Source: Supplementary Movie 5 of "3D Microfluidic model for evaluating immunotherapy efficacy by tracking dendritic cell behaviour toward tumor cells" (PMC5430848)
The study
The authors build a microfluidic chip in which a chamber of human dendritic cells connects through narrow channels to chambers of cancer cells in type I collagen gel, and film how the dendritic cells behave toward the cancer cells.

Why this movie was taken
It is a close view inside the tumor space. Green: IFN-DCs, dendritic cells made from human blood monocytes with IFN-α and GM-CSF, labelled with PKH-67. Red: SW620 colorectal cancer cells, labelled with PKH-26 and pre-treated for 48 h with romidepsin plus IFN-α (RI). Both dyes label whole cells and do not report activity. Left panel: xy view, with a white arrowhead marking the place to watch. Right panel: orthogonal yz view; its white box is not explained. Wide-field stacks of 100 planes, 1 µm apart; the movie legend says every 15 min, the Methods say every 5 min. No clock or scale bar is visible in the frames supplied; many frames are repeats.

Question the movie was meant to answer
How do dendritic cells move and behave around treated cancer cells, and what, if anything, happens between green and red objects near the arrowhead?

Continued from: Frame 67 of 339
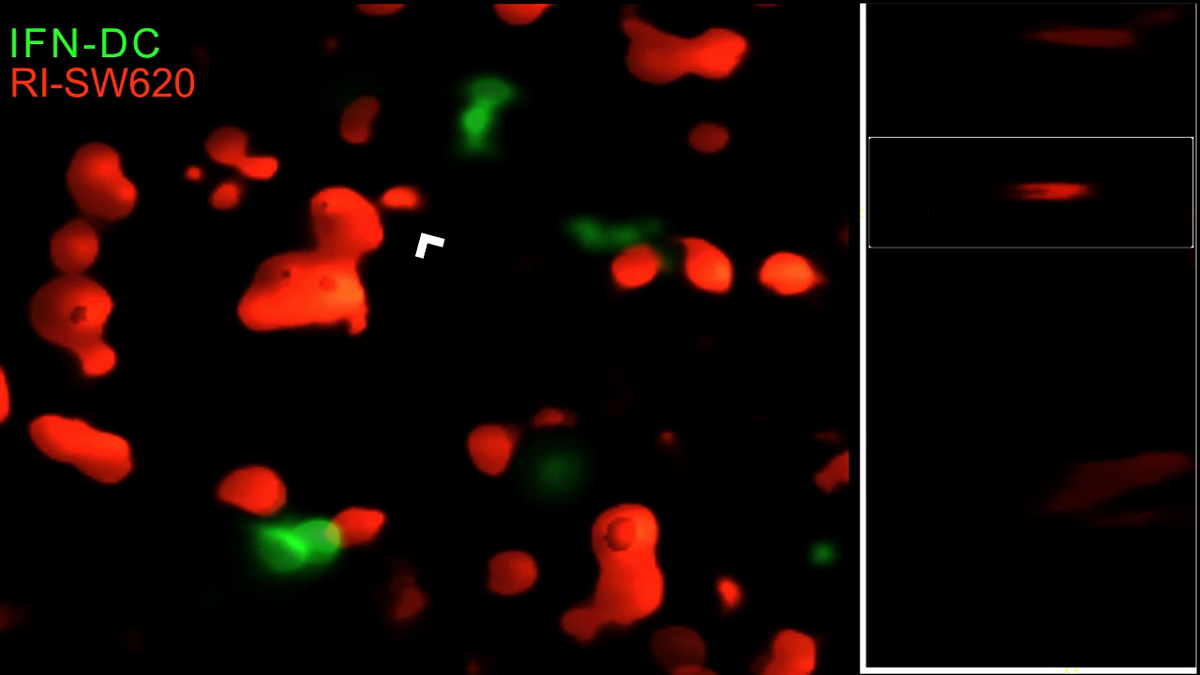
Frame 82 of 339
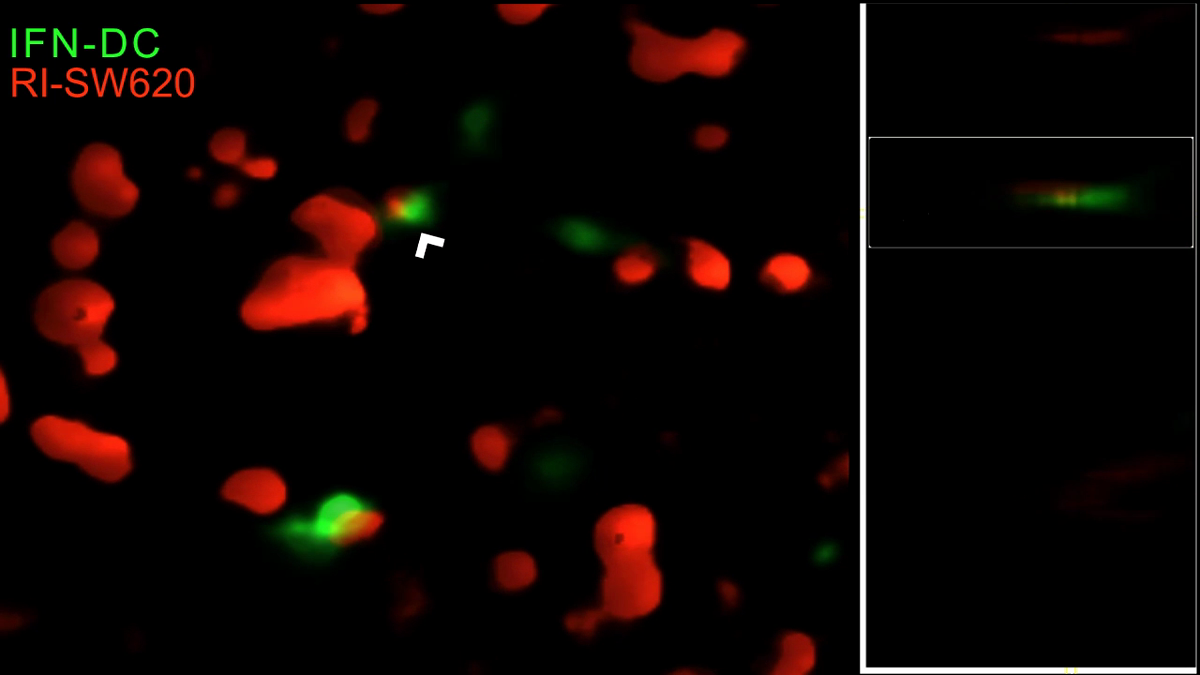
The IFN-DC again meets the small SW620 body by the arrowhead, but this is the encounter of frame 18 replayed and not a second visit. A compact PKH-67 cell lies against the body's outer side, with only a faint, blended image left at its earlier place. It is still one approach, so it cannot tell chemotaxis from chance.

This time the yz section changes together with the xy view. PKH-67 appears at the body's own level and meets PKH-26 at the same depth across a narrow mixed band, so the two views agree that the cells touch. This is the best evidence for true contact, perhaps with membrane starting to wrap the target. The small body is smaller and dimmer, but PKH-26 also drops in untouched SW620 cells and throughout the section's depth, so a general loss of signal is involved; with axial blur as well, uptake is unproven.

The brightest IFN-DC has moved farther over the second tumor cell, widening their overlap, while the third still trails a tail toward its old target.

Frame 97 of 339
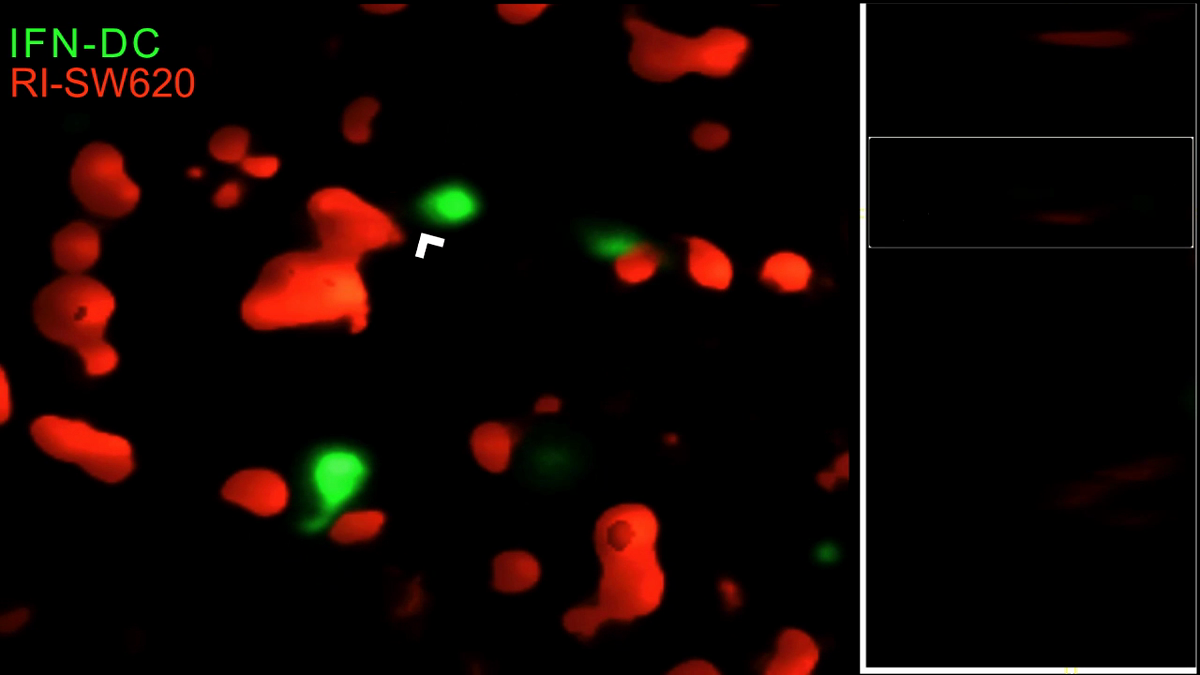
The two engaged IFN-DCs come off their targets, replaying the disengagement seen at frame 33. All three active IFN-DCs and the cluster's pointed tip repeat that arrangement, which independent crawling cells would hardly do together.

The biology is still one reversible encounter per cell. The brightest IFN-DC shifts its body away and trails a narrow tail beside an intact tumor cell, while the third contracts toward its own target. By the arrowhead, the IFN-DC rounds up without visible PKH-26, and the small SW620 body is no longer separate from, or beside, the cluster.

The yz section lost its PKH-67 a few frames before the xy view changed because it steps through the time points faster, so the loss fits the IFN-DC leaving that slice. The body's PKH-26 leaves its level at the same time and at every depth, with only a faint trace at the level of the cluster's tip. Contact followed by separation is therefore well supported, but whether the body was pushed aside, joined the cluster or was taken up is not shown.

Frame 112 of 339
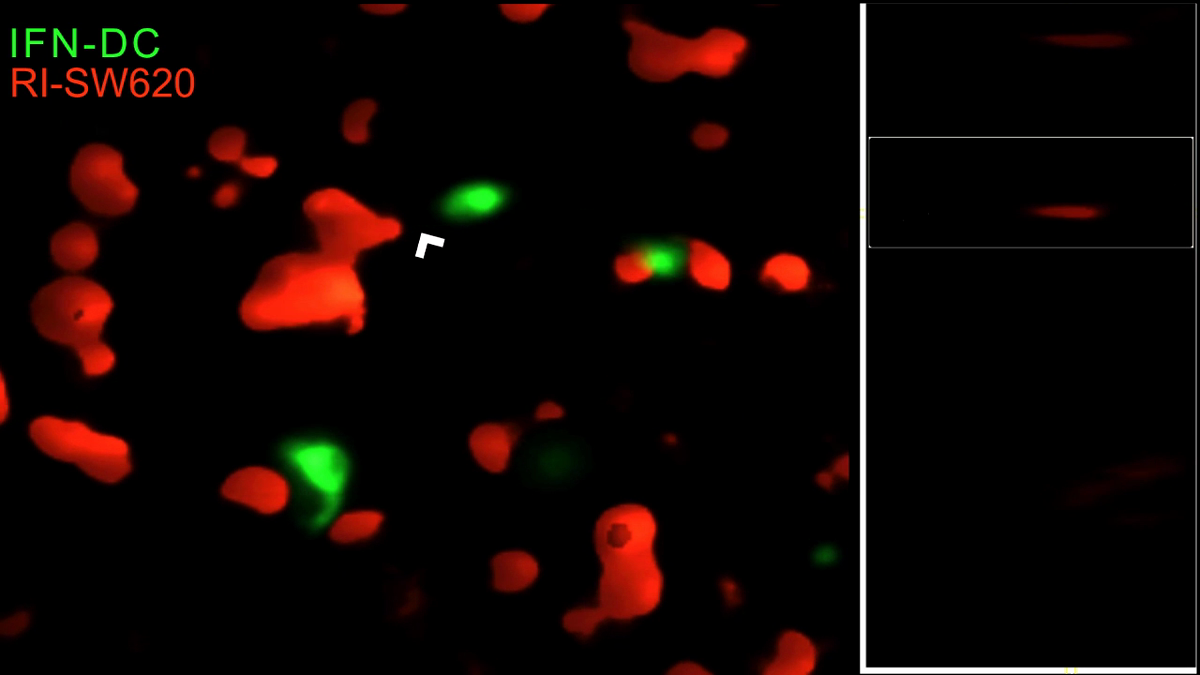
The three IFN-DCs are crawling on, but they retrace the step described at frame 48, so this is the replay continuing and not a second round of searching. By the arrowhead, the IFN-DC again draws away from the cluster, elongated along its path and without visible PKH-26, while the cluster's tip again rounds into a knob. The third again enters the gap between its tumor pair and overlaps one of them, and the brightest again broadens its front beside one SW620 cell with its tail curving toward the other.

The short steps and changing shapes fit amoeboid migration, probably a front-and-rear cycle of actin protrusion and myosin contraction, with little lasting adhesion to hold a cell at its target.

The boxed yz section brightens only in PKH-26, so it probably cuts through tumor material the IFN-DC is not touching in that plane. That supports neither uptake nor lasting contact; small fragments could still be missed.

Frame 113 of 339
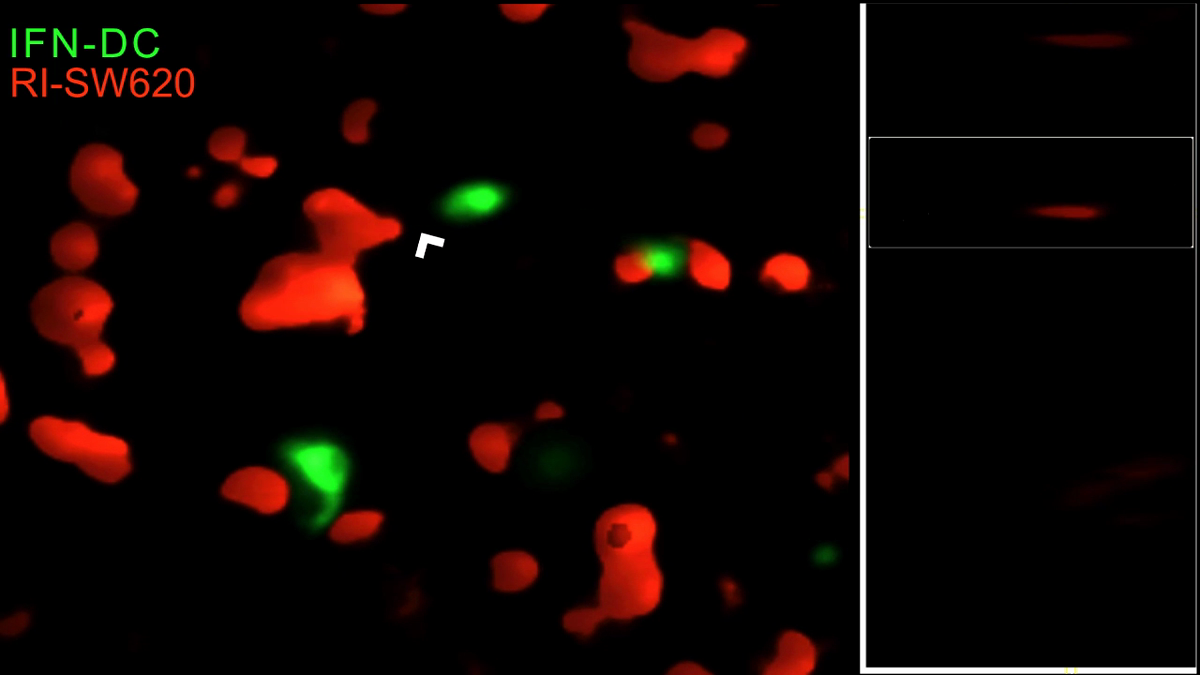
The three IFN-DCs and their SW620 neighbours did not visibly change. Every cell keeps its outline, and the yz section is the same, with PKH-26 but no PKH-67 in its box. This is most likely a repeat of the same time point, so it does not show that the IFN-DCs paused or attached.

The biological reading therefore stays where it was. By the arrowhead, the IFN-DC lies clear of the cluster's knob with no visible PKH-26 inside it, which fits a cell that touched and left, though fragments too small or dim to see could be on board. The third IFN-DC still overlaps one cell of its tumor pair. Because this is the same image held longer, that overlap cannot count as a lasting contact, and stacking in depth remains possible.

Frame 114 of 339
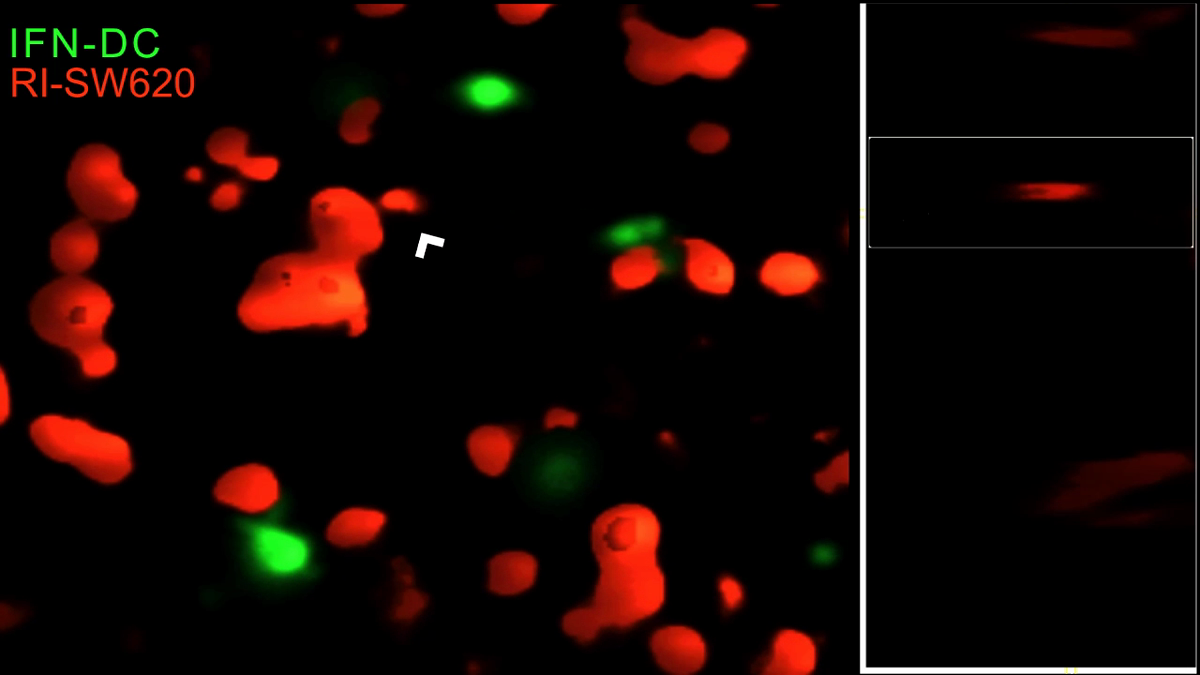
The IFN-DCs have not crawled anywhere in this step: the sequence has jumped from its last time point back to its first. All cells, and now the yz section as well, match the opening at once. The lone IFN-DC is again compact and nearly two cell lengths from where it ended, the brightest lies beside its first tumor cell with a faint process reaching back, and the third lies at the outer edge of its tumor cell. No crawling speed can be taken from this jump, and the intact small SW620 body shows the state before the visit, so it does not argue against engulfment.

The comparison of end and start is still useful. Between them, the only SW620 change at the arrowhead is that a separate small body has been replaced by a knob on the cluster, while the larger tumor cells near the other two IFN-DCs remain. The dark pits in several SW620 cells appear together as they brighten, so they are probably display saturation, not bites. The yz section holds only PKH-26, giving no evidence of uptake.

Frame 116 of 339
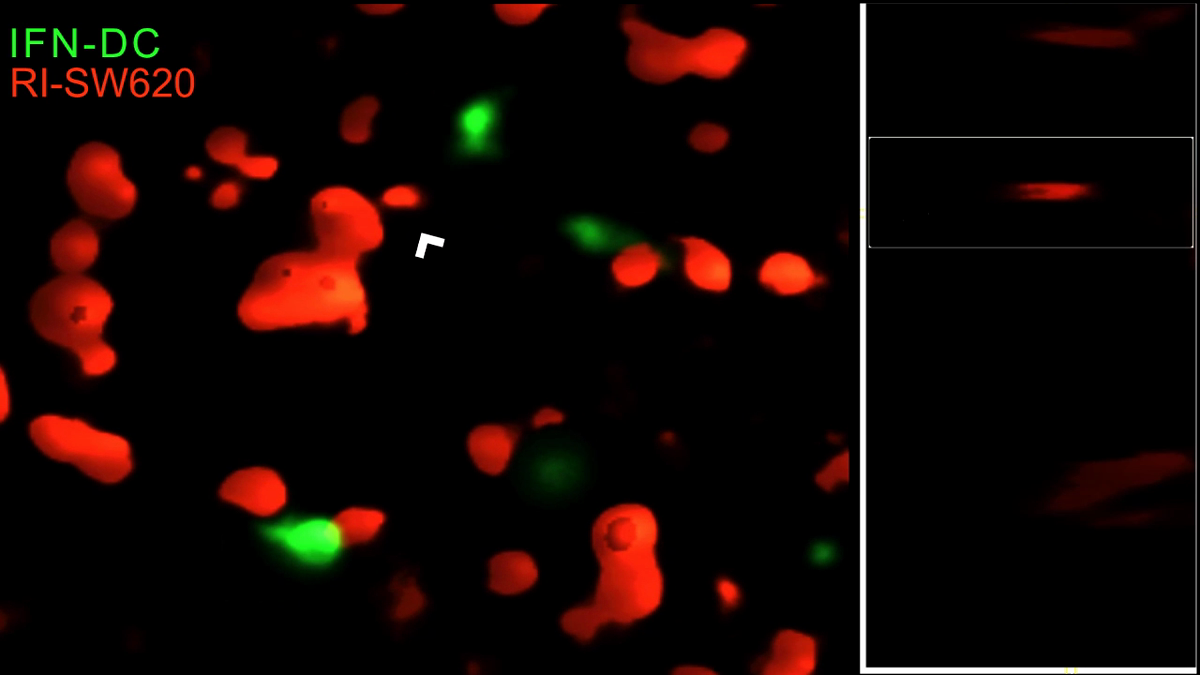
The IFN-DCs start their search again: the lone cell elongates toward the small SW620 body by the arrowhead, the third extends away from its tumor cell, trailing a thin rear, and the brightest swings its body onto the second SW620 cell with a tapered tail behind. These shapes fit polarized amoeboid crawling, but they match frame 3, so this is the replay of the first step. The mixed signal on the second tumor cell is the same first meeting, and could be overlap in depth.

The small body is intact here because the IFN-DC has not yet reached it. Its fate after contact stays open: stuck to the cluster, pushed out of the slice, or partly or wholly engulfed. The yz section shows only PKH-26, so it adds nothing on uptake.

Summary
Romidepsin/IFN-α-treated SW620 cells mostly stay in place while IFN-DCs crawl among them, stretching, trailing tails and rounding up, as in amoeboid migration. In other work, romidepsin plus IFN-α makes SW620 cells release the danger signal HMGB1, and IFN-DCs take up SW620 cells efficiently when azacitidine is added (PMC5041985); this movie labels neither signal. The lone IFN-DC starts apart (frame 1), elongates toward the small SW620 body by the arrowhead (3), lies against it (18), backs off (33) and moves farther away (48). Its steps are about 0.6, 1.8, 0.6 and 0.4 cell lengths. As it leaves, the small body disappears as a separate object and the cluster gains a pointed tip, then a knob. The brightest IFN-DC moves from one tumor cell to overlap a neighbour, then withdraws its body, leaving that neighbour in place. A third keeps reshaping around a tumor pair. Frame 52 restarts the sequence, and the rest of the movie, through frame 339, repeats it. The xy view holds five distinct time points: about 1 h at 15 min intervals or 20 min at 5 min, if none was skipped. The yz section holds six, and runs faster.

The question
Partly answered. IFN-DCs move actively and meet treated tumor cells briefly: they approach, touch and separate. Contact at the arrowhead is well supported, because the yz section shows PKH-67 meeting PKH-26 at the same level and depth (22–30), and at frame 82 it changes together with the xy view. The two panels otherwise look out of step only because the section advances about every 10 frames and the xy view every 15. The movie's legend calls this encounter phagocytosis of an apoptotic body. The frames are compatible with that but do not prove it. In favour, the PKH-26 remnant lies within the depth span of the IFN-DC signal, and afterwards the body is gone from that slice at every depth, so simple defocus is unlikely. Against a firm reading, PKH-26 dims across the whole field at contact, axial blur can create a mixed band, and the departing IFN-DC carries no visible PKH-26 in its plane, where a compact fragment with about a tenth of the body's signal should have shown. One approach cannot distinguish attraction from chance, and this movie has no untreated control.

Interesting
First, the small SW620 body disappears as the cluster gains a tip (18 to 33), and the section's last time point, never shown in xy, has about three times more PKH-26 at the knob's level without PKH-67 (52–60). The IFN-DC may have pushed the body onto the cluster or eaten it while the cluster made its own protrusion. Confidence is high for the change, low for the cause. Confocal stacks every minute, with a pH-sensitive tumor label and uptake blocked, would separate these.

Second, the brightest IFN-DC keeps its tail near one tumor cell as its body moves (3, 33, 48). The tail could be a slow-detaching rear or a membrane tether that transfers material. Confidence is moderate for the tail, low for tethering. Image actin and membrane at high resolution, and inhibit myosin or integrins.

Third, a blurred IFN-DC near a central tumor cell hardly moves in xy while others crawl (1, 3, 18, 33, 48). It may be less motile, dying or held by its target. Confidence is moderate for the xy stillness, since it is out of focus. Track many cells in 3D with viability and maturation markers.

